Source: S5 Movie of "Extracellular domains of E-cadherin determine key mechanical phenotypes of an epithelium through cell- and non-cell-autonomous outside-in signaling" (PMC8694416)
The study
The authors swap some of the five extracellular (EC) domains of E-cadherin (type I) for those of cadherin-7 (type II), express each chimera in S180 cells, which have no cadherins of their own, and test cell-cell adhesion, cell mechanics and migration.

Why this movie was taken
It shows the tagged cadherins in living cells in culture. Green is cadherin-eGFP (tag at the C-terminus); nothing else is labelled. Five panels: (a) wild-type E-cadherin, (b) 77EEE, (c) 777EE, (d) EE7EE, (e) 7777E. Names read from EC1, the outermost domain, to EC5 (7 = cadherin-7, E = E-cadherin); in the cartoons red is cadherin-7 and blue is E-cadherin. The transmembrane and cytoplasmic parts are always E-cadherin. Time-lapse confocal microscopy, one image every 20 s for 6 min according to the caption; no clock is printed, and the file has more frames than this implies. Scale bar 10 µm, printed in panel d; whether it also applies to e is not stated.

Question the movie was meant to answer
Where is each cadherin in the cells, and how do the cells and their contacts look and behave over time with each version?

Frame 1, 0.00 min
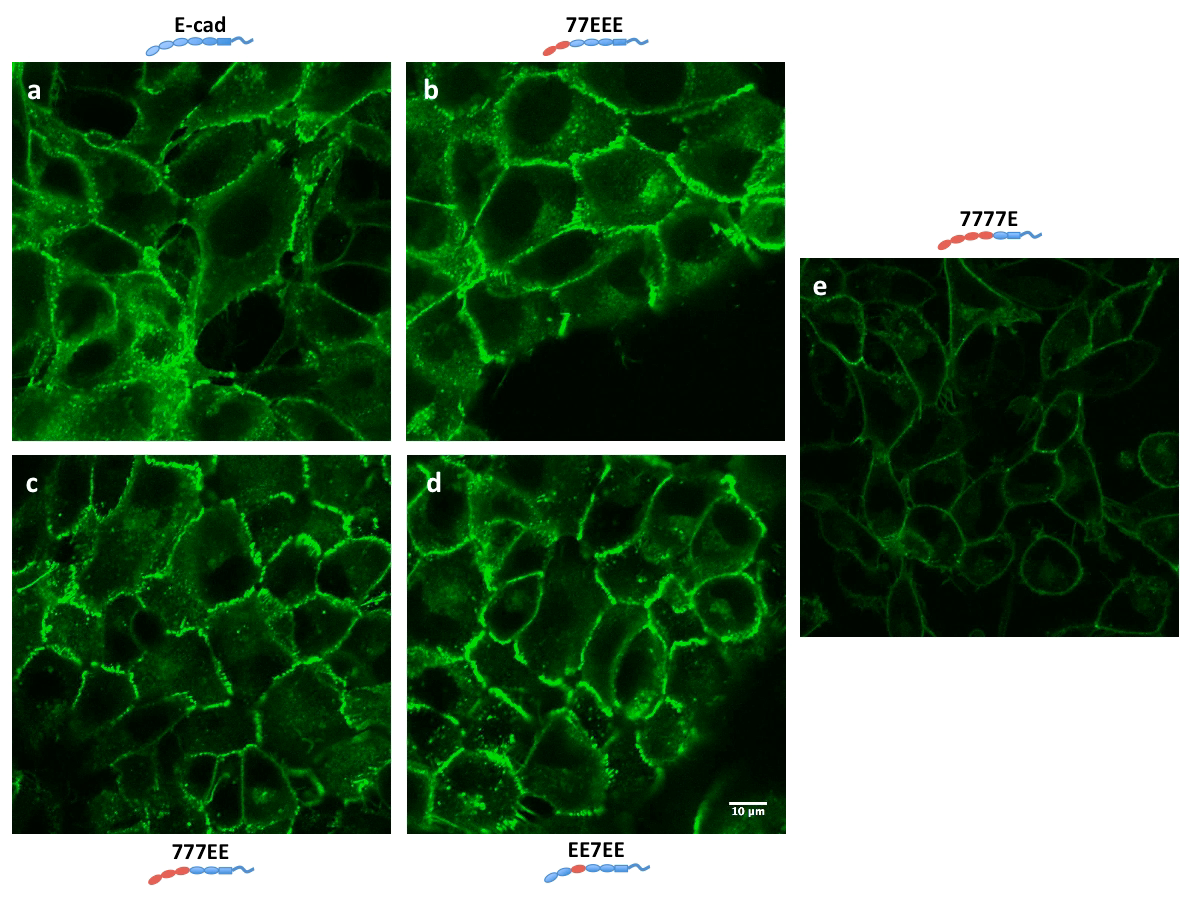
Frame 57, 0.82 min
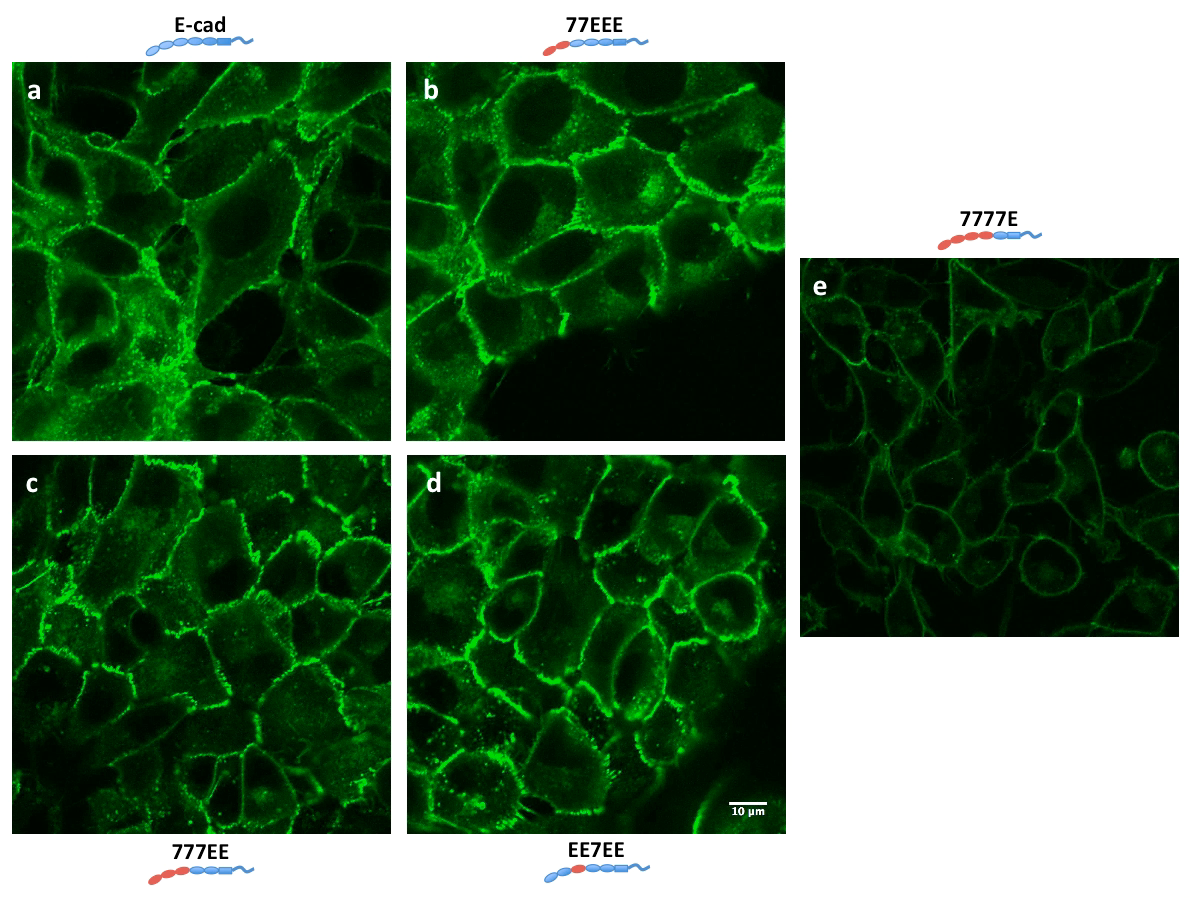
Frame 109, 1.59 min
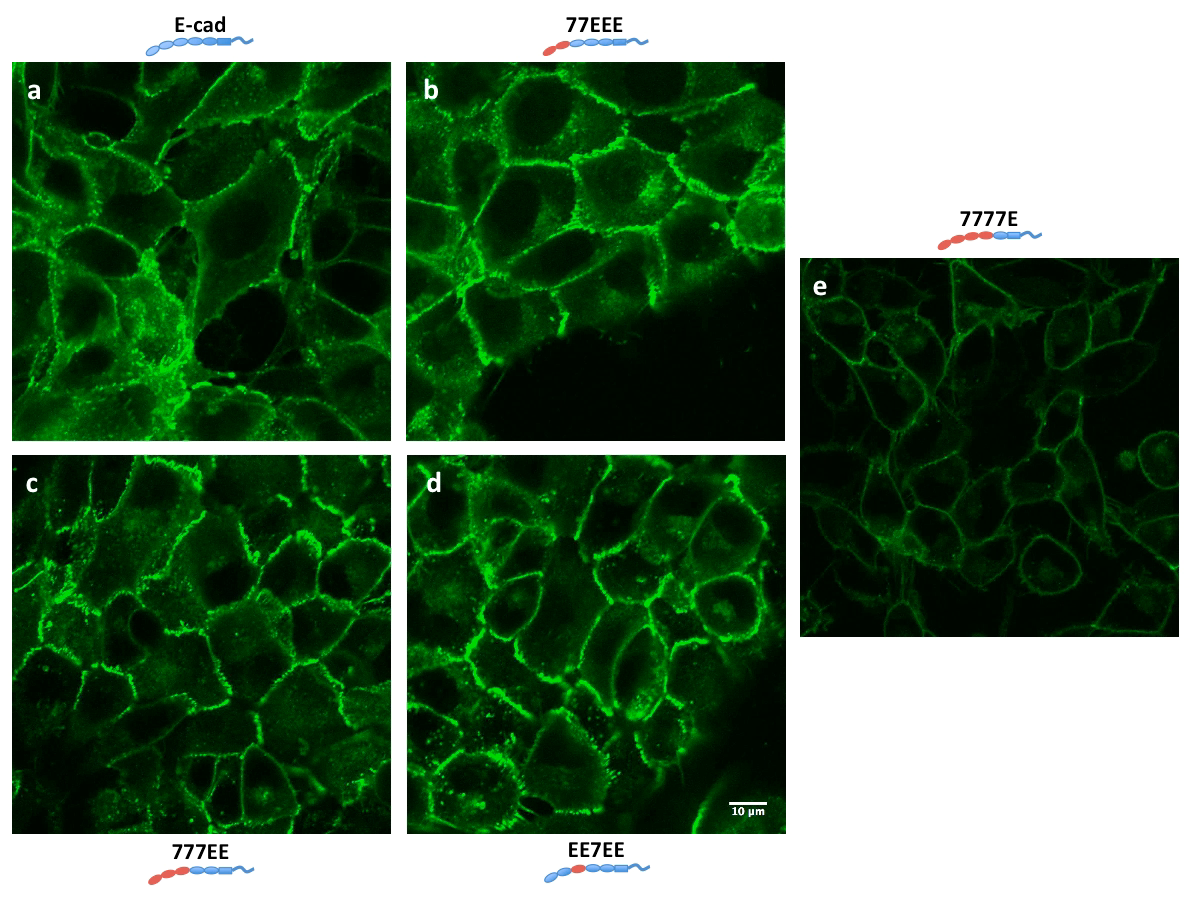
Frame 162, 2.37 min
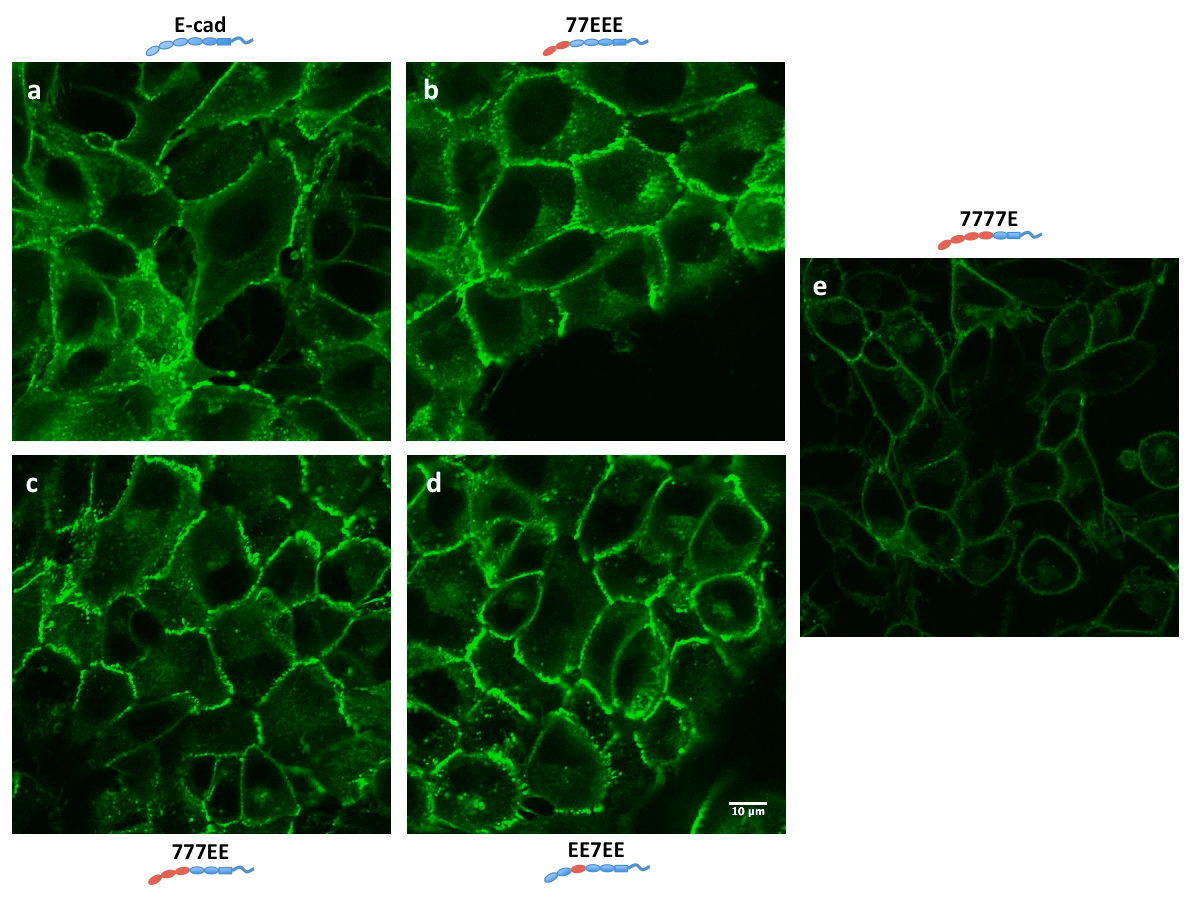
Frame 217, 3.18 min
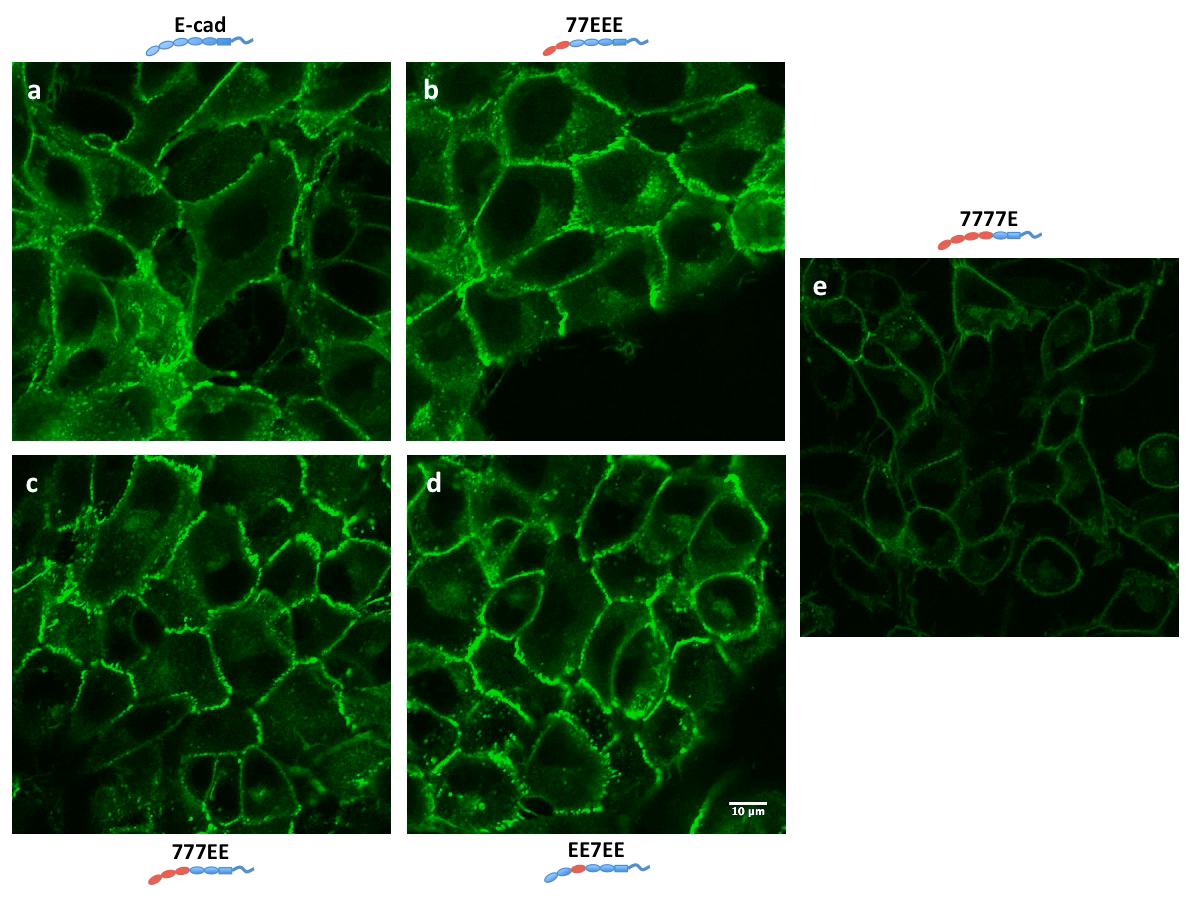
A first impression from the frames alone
Thick serrated junctions are present with 777EE and absent with 7777E, a difference of EC4 only. Seen: 777EE cells keep thick, toothed junctions throughout, while 7777E lines contacts and free rounded membrane with a similar thin outline and never builds a thick junction. Known: most trans binding is by EC1, which is cadherin-7 in both. Inference: E-cadherin EC4, or the EC3-EC4 or EC4-EC5 boundary, may support lateral packing, or a longer cadherin-7 block may fold, space or glycosylate differently. This points to a threshold rather than a graded loss. The 7777E signal is also dimmer, so lower surface expression could explain it.

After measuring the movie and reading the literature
777EE junctions often toothed, 7777E outlines smooth
Cells whose E-cadherin has its outer three domains swapped for cadherin-7 build bright and often toothed cell-cell junctions, while cells with four domains swapped show only faint smooth outlines, as the source paper already reports; the second cell line also carries much less of the protein, so the cause is not settled.

What the claim most needs cannot be tested here: 777EE and 7777E cells at equal surface level, and an EEE7E construct. The available substitute, contacts of similar brightness, was inconclusive: only 6 of 22 777EE contacts qualify, 4 rougher than every 7777E contact and 2 as smooth (p=0.07). Thin wild-type E-cad contacts are also as smooth as 7777E (n=6, p=0.28).

Within those limits, the contrast in the movie is real but not quite as described. 777EE contacts are over twice as bright as 7777E contacts (144 against 64, n=22 and 13), yet width at half height barely differs (1.18 and 1.05 um, p=0.23). A contact-averaged width differs at first and overlaps later. The apparent thickness is largely brightness. The teeth are genuine: 12 of 22 777EE contacts are rougher than all 13 7777E contacts (p=0.0009), though 10 of 22 fall within the 7777E range. Without picking contacts, the 7777E panel is the smoothest of the five at 5 of 5 times, and dimming the 777EE panel does not mimic it. In 7777E, contacts are about 1.2-1.4 times as bright as free membrane, but with five free edges enrichment is neither shown nor excluded.

The best explanation is that 7777E recruits and clusters the cadherin-catenin complex poorly. Fixed cells imaged at identical settings agree: junctional cadherin about 0.4 of E-cad, diffuse catenins, no vinculin colocalisation. That EC4 itself is responsible is inferred. Flow cytometry peaks, read by eye, are about 18,000 for 777EE, 4,000 for 7777E and 2,300 for untransfected cells, a large mismatch the paper calls small. Brightness does not predict smoothness within 777EE (rho 0.05), which favours a protein effect; the thin E-cad contacts favour expression. An E-cadherin with N-cadherin's EC4 adheres normally in other cells (PMC12669962). A long cadherin-7 block or its boundary also remains possible, and a threshold cannot be claimed.

No other opened movie shows these lines in fluorescence. S7 and Fig 6 show 7777E non-cohesive, while Fig 5 shows 777EE sheets falling apart once lifted, so toothed junctions do not mean strong tissue.

The finding is the source paper's own: a Results heading, Figs 1d-e and 7, the citation of this movie, and a Discussion that already proposes EC4 cis interactions. Only the contact-smoothness measurement is added, from one field per cell line, with contacts that are not independent replicates and unstated live display settings.

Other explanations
(a) Expression below a clustering threshold. For: flow peaks; junction level 0.4 of E-cad; thin E-cad contacts as smooth as 7777E (5 of 6 within its range); 2 of 6 brightness-matched 777EE contacts equally smooth. Against: 4 of 6 matched 777EE contacts rougher than all 13 of 7777E; no brightness-smoothness relation within 777EE (rho 0.05) or 7777E (rho -0.03). Dimming an image is not lowering the protein. Probability as main cause 0.35.
(b) Long cadherin-7 block or the 4-5 hybrid boundary: folding, spacing, glycosylation or delivery. For: untested in cells. Against: modelled calcium sites are preserved and some protein reaches the membrane. 0.2.
(c) Weak trans binding by cadherin-7 EC1-2 alone. Against: 77EEE and 777EE share EC1-2 and form junctions. Under 0.05.
(d) Display scaling or saturation. Accounts for much of the apparent thickness; does not account for texture, and fixed images at identical settings agree. Under 0.05 for the texture.
(e) Field, spreading or focal-plane difference. One field per line; not excluded. Fig 1d, Fig 6b and S7 agree on poor cohesion, but looser cells could themselves give smoother outlines as a consequence.
Threshold or graded loss: cannot be decided from four chimeras with unmatched expression.

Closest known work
Nearest: PMC8694416, the source paper (opened): same cells, constructs, movie and conclusion, including EC4 cis interactions as a hypothesis. Left as new: only a measurement of contact smoothness, the small width difference, and the overlap with thin E-cad contacts. PMC12669962 (opened passages): E-cadherin with EC4 exchanged for N-cadherin's or deleted; adhesion like wild type at similar levels, but EGFR association and junctional EGFR lost. Same domain; differs in partner cadherin, cells and readout; it cites Kim et al. 2000 for an EMT effect of that swap (original not opened). PMC3847041 (opened passages): N-cadherin W2A and cis mutants delay or prevent junction or spheroid assembly; different mutations. PMC7505656 (abstract only): cis interactions stabilise cadherin clusters; general mechanism.

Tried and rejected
Thickness as discriminator: p=0.23 per position, 0.028 for averaged band at frame 8, overlapping later. Along-contact variation p=0.33; peak/flank ratio p=0.8; lateral edge roughness c against e p=0.019 but small (0.26 against 0.19 um). Brightness-matched contacts: p=0.07, n=6. Thin E-cad contacts: not rougher than 7777E, p=0.28, n=6; brighter E-cad contacts are, p=0.0003, n=6, though both groups were chosen by eye. This weakens my earlier use of whole-panel E-cad texture against the expression rival, because that measure includes non-contact haze. Contact/free ratio in 7777E: interval 0.93-3.05, too wide to use. 77EEE free-edge widths and late-frame values at fixed endpoints unreliable (no ridge, drift). S1 comparison widefield and differently scaled. S2, S3, S7 have no fluorescence.

